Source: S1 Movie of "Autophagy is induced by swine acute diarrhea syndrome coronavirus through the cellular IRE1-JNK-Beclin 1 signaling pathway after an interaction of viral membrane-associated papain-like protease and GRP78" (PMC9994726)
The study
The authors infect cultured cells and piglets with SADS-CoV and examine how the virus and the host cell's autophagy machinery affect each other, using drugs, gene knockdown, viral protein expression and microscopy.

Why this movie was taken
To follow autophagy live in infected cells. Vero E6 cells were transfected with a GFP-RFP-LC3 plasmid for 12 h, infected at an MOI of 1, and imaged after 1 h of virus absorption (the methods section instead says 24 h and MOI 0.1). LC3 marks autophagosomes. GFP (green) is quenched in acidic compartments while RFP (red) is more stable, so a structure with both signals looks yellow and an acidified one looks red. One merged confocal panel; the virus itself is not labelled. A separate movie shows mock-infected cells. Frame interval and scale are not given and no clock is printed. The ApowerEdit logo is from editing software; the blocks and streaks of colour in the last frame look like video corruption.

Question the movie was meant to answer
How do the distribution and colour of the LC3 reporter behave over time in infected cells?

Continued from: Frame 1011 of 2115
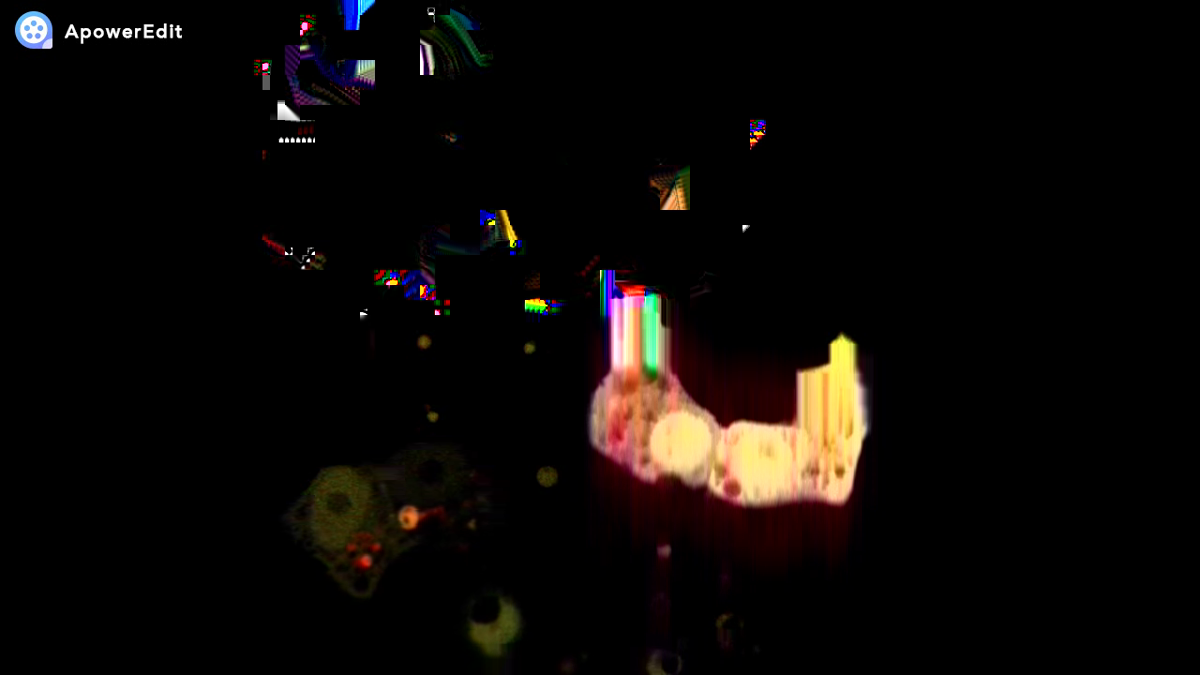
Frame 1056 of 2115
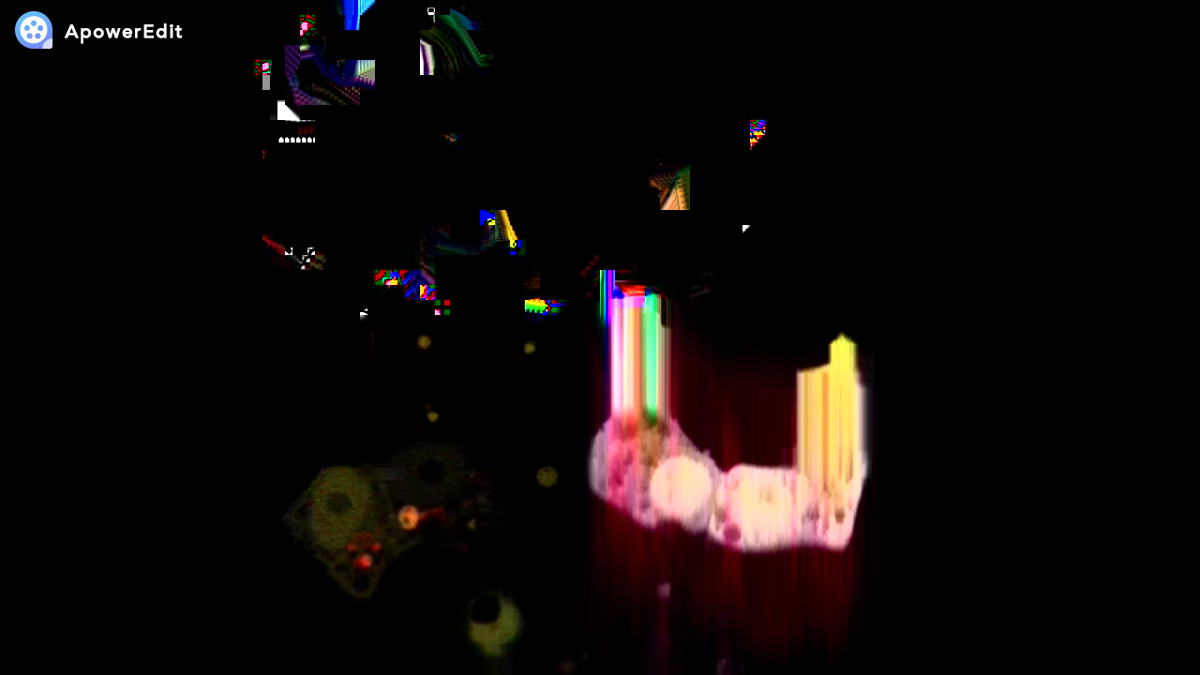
Autophagy in these cells remains unreadable, and nothing here can be taken as a response to infection. The bright pair paled further toward white, including over both nuclei, where LC3 is diffuse and not enclosed in acidic compartments. A GFP-RFP reporter can only give mixtures of its two signals, so whitening cannot mean altered quenching, LC3 lipidation or autolysosome number; it is accumulating decoding error.

The pair keeps sliding at a steady pace with its nuclei, the right cell's small vacuoles and its RFP-rich compartment held in nearly the same arrangement, whereas living cells would be expected to shuffle their vesicles. Debris below is carried along and partly out of view, which is not clearance. The flat cell's puncta and the rounded cell's vacuole are unchanged, again probably carried-over image data, so survival cannot be judged either.

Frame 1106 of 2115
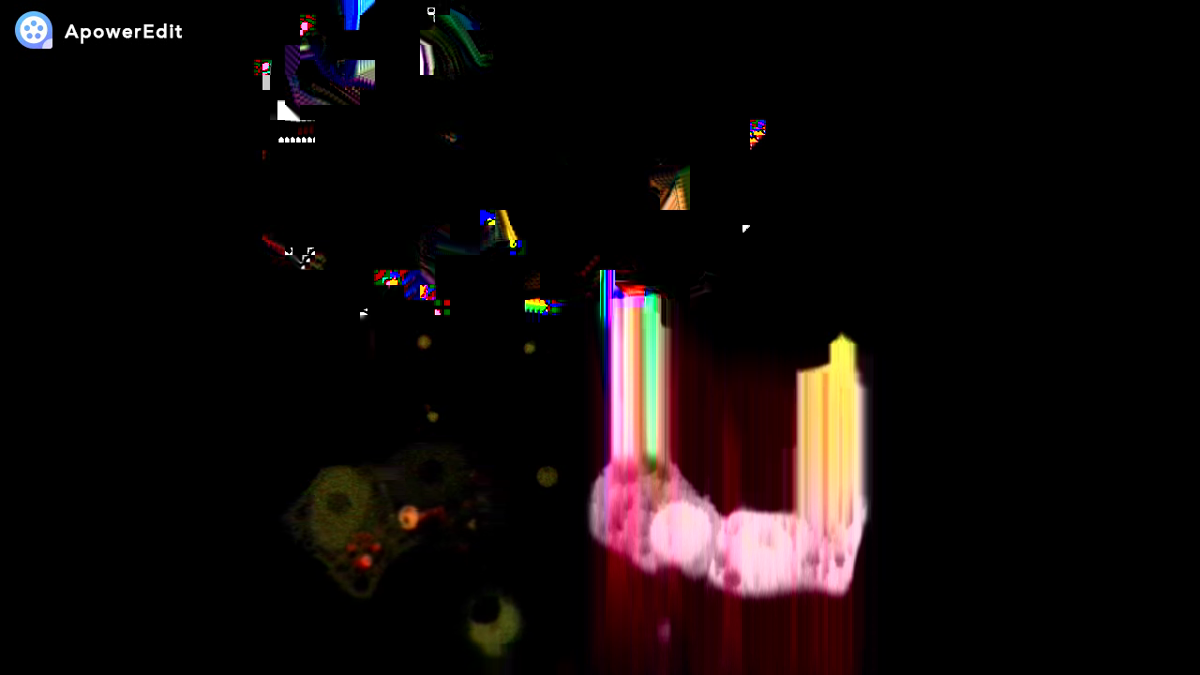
The cells show no interpretable autophagic response in this interval. The bright pair's nuclei and cytoplasm lose apparent GFP relative to RFP, which could be mistaken for widespread quenching in acidic compartments. But the shift is gradual and nearly uniform, and it includes both nuclei, where LC3 is soluble and cannot be inside an autolysosome. The resulting tint also lies outside any mixture of the two reporters, so this is continuing decoding error and not a rise in flux.

The pair keeps sliding at the same steady rate with the remaining debris body below it, and the right cell's RFP-rich compartment and small vacuoles hold their arrangement. The flat cell's juxtanuclear puncta and the rounded cell's vacuole are also unchanged. That stillness again points to carried-over image data, so neither stable autolysosomes nor survival can be inferred, and late maturation in infected cells remains untested.

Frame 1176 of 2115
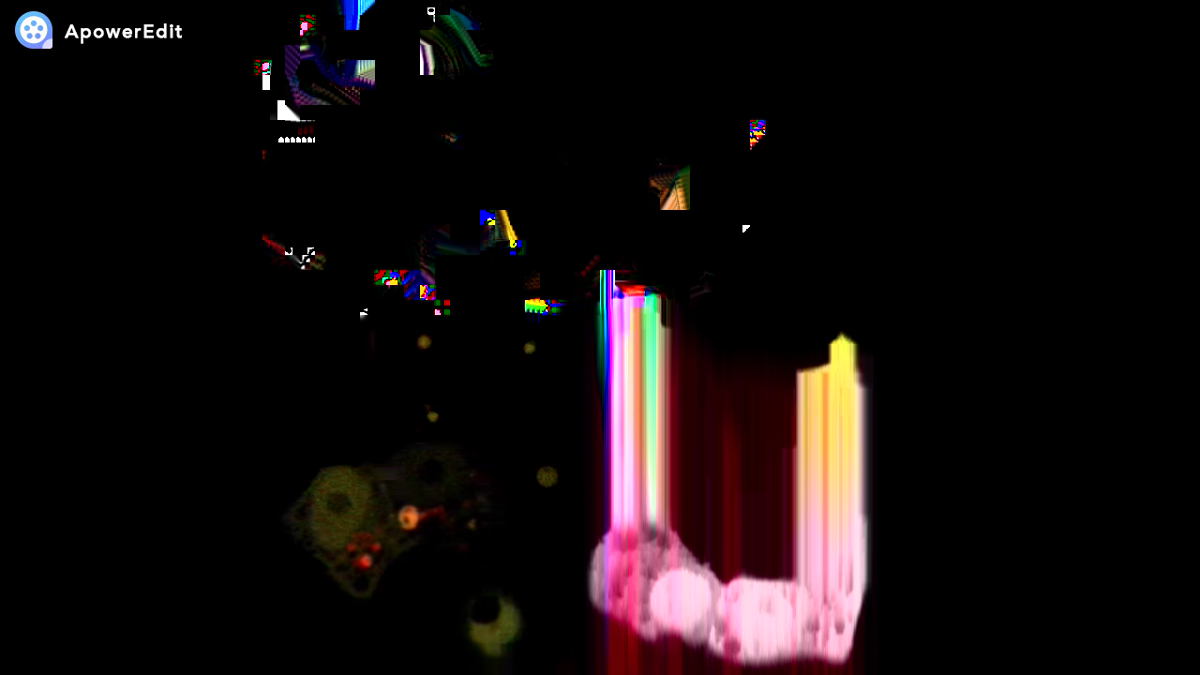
Autophagy in these cells is still unreadable, and the interval gives no evidence for or against a response to infection. The right bright cell's RFP-rich compartment loses much of its tint and comes to look like the small vacuoles around it, which could be mistaken for loss of acidity or for its contents being digested. The surrounding cytoplasm and nucleus wash out with it, though, so accumulating decoding error is the likelier cause. The left cell's greyer, more pitted flank is likewise not new vacuolation, because its bumps keep their arrangement while only their contrast changes.

The pair keeps sliding at the same steady rate, and the last debris body is carried out of view below it, which is not clearance. The flat cell's juxtanuclear puncta and the rounded cell's vacuole do not change, so survival and late autophagosome maturation remain untested.

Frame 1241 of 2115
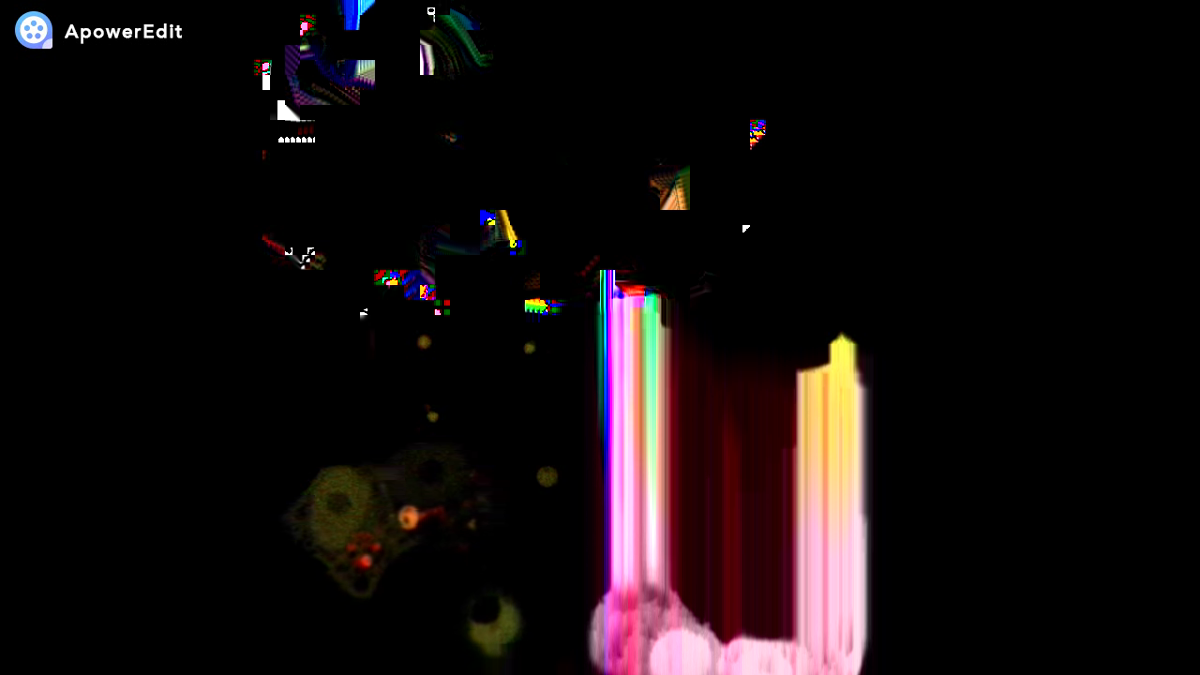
The cells show no readable autophagic change, and the little that could still be followed is now being lost. The bright pair keeps sliding at the same steady rate until the lower cytoplasm of both cells and part of each nucleus pass out of view. The right cell's small vacuoles and former RFP-rich compartment go with them, so their disappearance is neither digestion nor lysosomal clearance. The left cell's pitted flank keeps its pattern as it moves, which fits a displaced old image better than a living cytoplasm shuffling its vesicles.

The flat cell's juxtanuclear RFP puncta and the rounded cell's vacuole still do not change. With the two best reporter cells leaving the field, this stretch cannot show whether autophagosomes in infected cells go on acidifying or later stall.

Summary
LC3 is soluble until autophagy attaches it to forming autophagosomes. Fusion with lysosomes then acidifies them, quenching GFP while RFP persists. At frame 1, the two bright adjoining Vero E6 cells had abundant diffuse LC3, including in their nuclei, and about twenty RFP-dominant puncta, so flux was probably already under way. These puncta roughly doubled in total area early, then stayed level to about frame 600, with few visible dual-signal structures. A flat cell with RFP puncta beside its nucleus emerged by frame 156.

Cells died around them: a strong expresser within the first 25 frames, a weak one by 311, and the bright pair's attached neighbour and two others between 311 and 466. The left bright cell then formed vacuoles beside its dead neighbour (466-621), and the right cell formed two where debris wedged against it (about frames 765 and 781). Several became RFP-rich by 931, consistent with engulfment and acidification. Video corruption began by about 933, so later sliding, paling and stillness are not cell behaviour. Elapsed times are unknown.

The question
The movie answers this partly. Until frame 931, LC3 in the surviving bright cells combined a large diffuse pool with many mostly RFP-dominant puncta, later joined by larger RFP-rich compartments (frames 1, 466, 931). Punctum number showed no clear sustained rise; RFP-dominant area rose again after about 620, mainly with those compartments, which may be phagosomes. Dual-signal structures rarely stood out, which fits continuing acidification, but diffuse LC3 near the display ceiling, especially in the right cell, could hide some. Complete degradation is not shown.

Infection cannot be credited with this pattern: RFP puncta were present at the start and the virus is unlabelled. In the mock movie, readable to about frame 1400, cells also have diffuse and nuclear LC3, RFP puncta and occasional GFP-only or dual-signal spots. Their puncta look fewer, their reporter is more GFP-weighted, and no comparable wave of cell break-up or debris-linked vacuoles is obvious. With few cells and different expression levels, this contrast is suggestive only.

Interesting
1. Living reporter cells may eat dying neighbours. Vacuoles arose where debris touched both bright cells and later held RFP (frames 466-931), and the flat cell briefly bridged to a rounded cell and came away with an RFP-rich body (433-466). Confidence is moderate; infection-induced endolysosomal swelling is an alternative. Label corpses separately with a pH-sensitive dye, add LAMP1 and a membrane marker, and image in three dimensions.

2. Dead material can mimic autophagic flux. Two fragments and a corpse lobe became RFP-dominant (353-457, 621-641, 773-821), as expected when phagocytes acidify corpses carrying a tandem red-green reporter [PMC11024195]. Yet one rounded cell lost half its GFP throughout, nucleus included, and then partly regained it (461-621), so dying cells may acidify by themselves. Confidence that this is not autophagy is high; the mechanism is uncertain. Use a cytosolic pH sensor, a membrane-integrity dye and bafilomycin A1; ATG16L1 mutants that block LC3 conjugation to single membranes could separate LC3-associated phagocytosis.

3. Weak expressers collapsed without an obvious dual-signal build-up, so death may not require stalled autophagy. Expression level did not predict fate: one strong expresser died first while two survived to 931. Confidence is low with so few cells. Compare infected and mock cultures using a viral marker, a caspase-3 reporter and single-cell tracking.

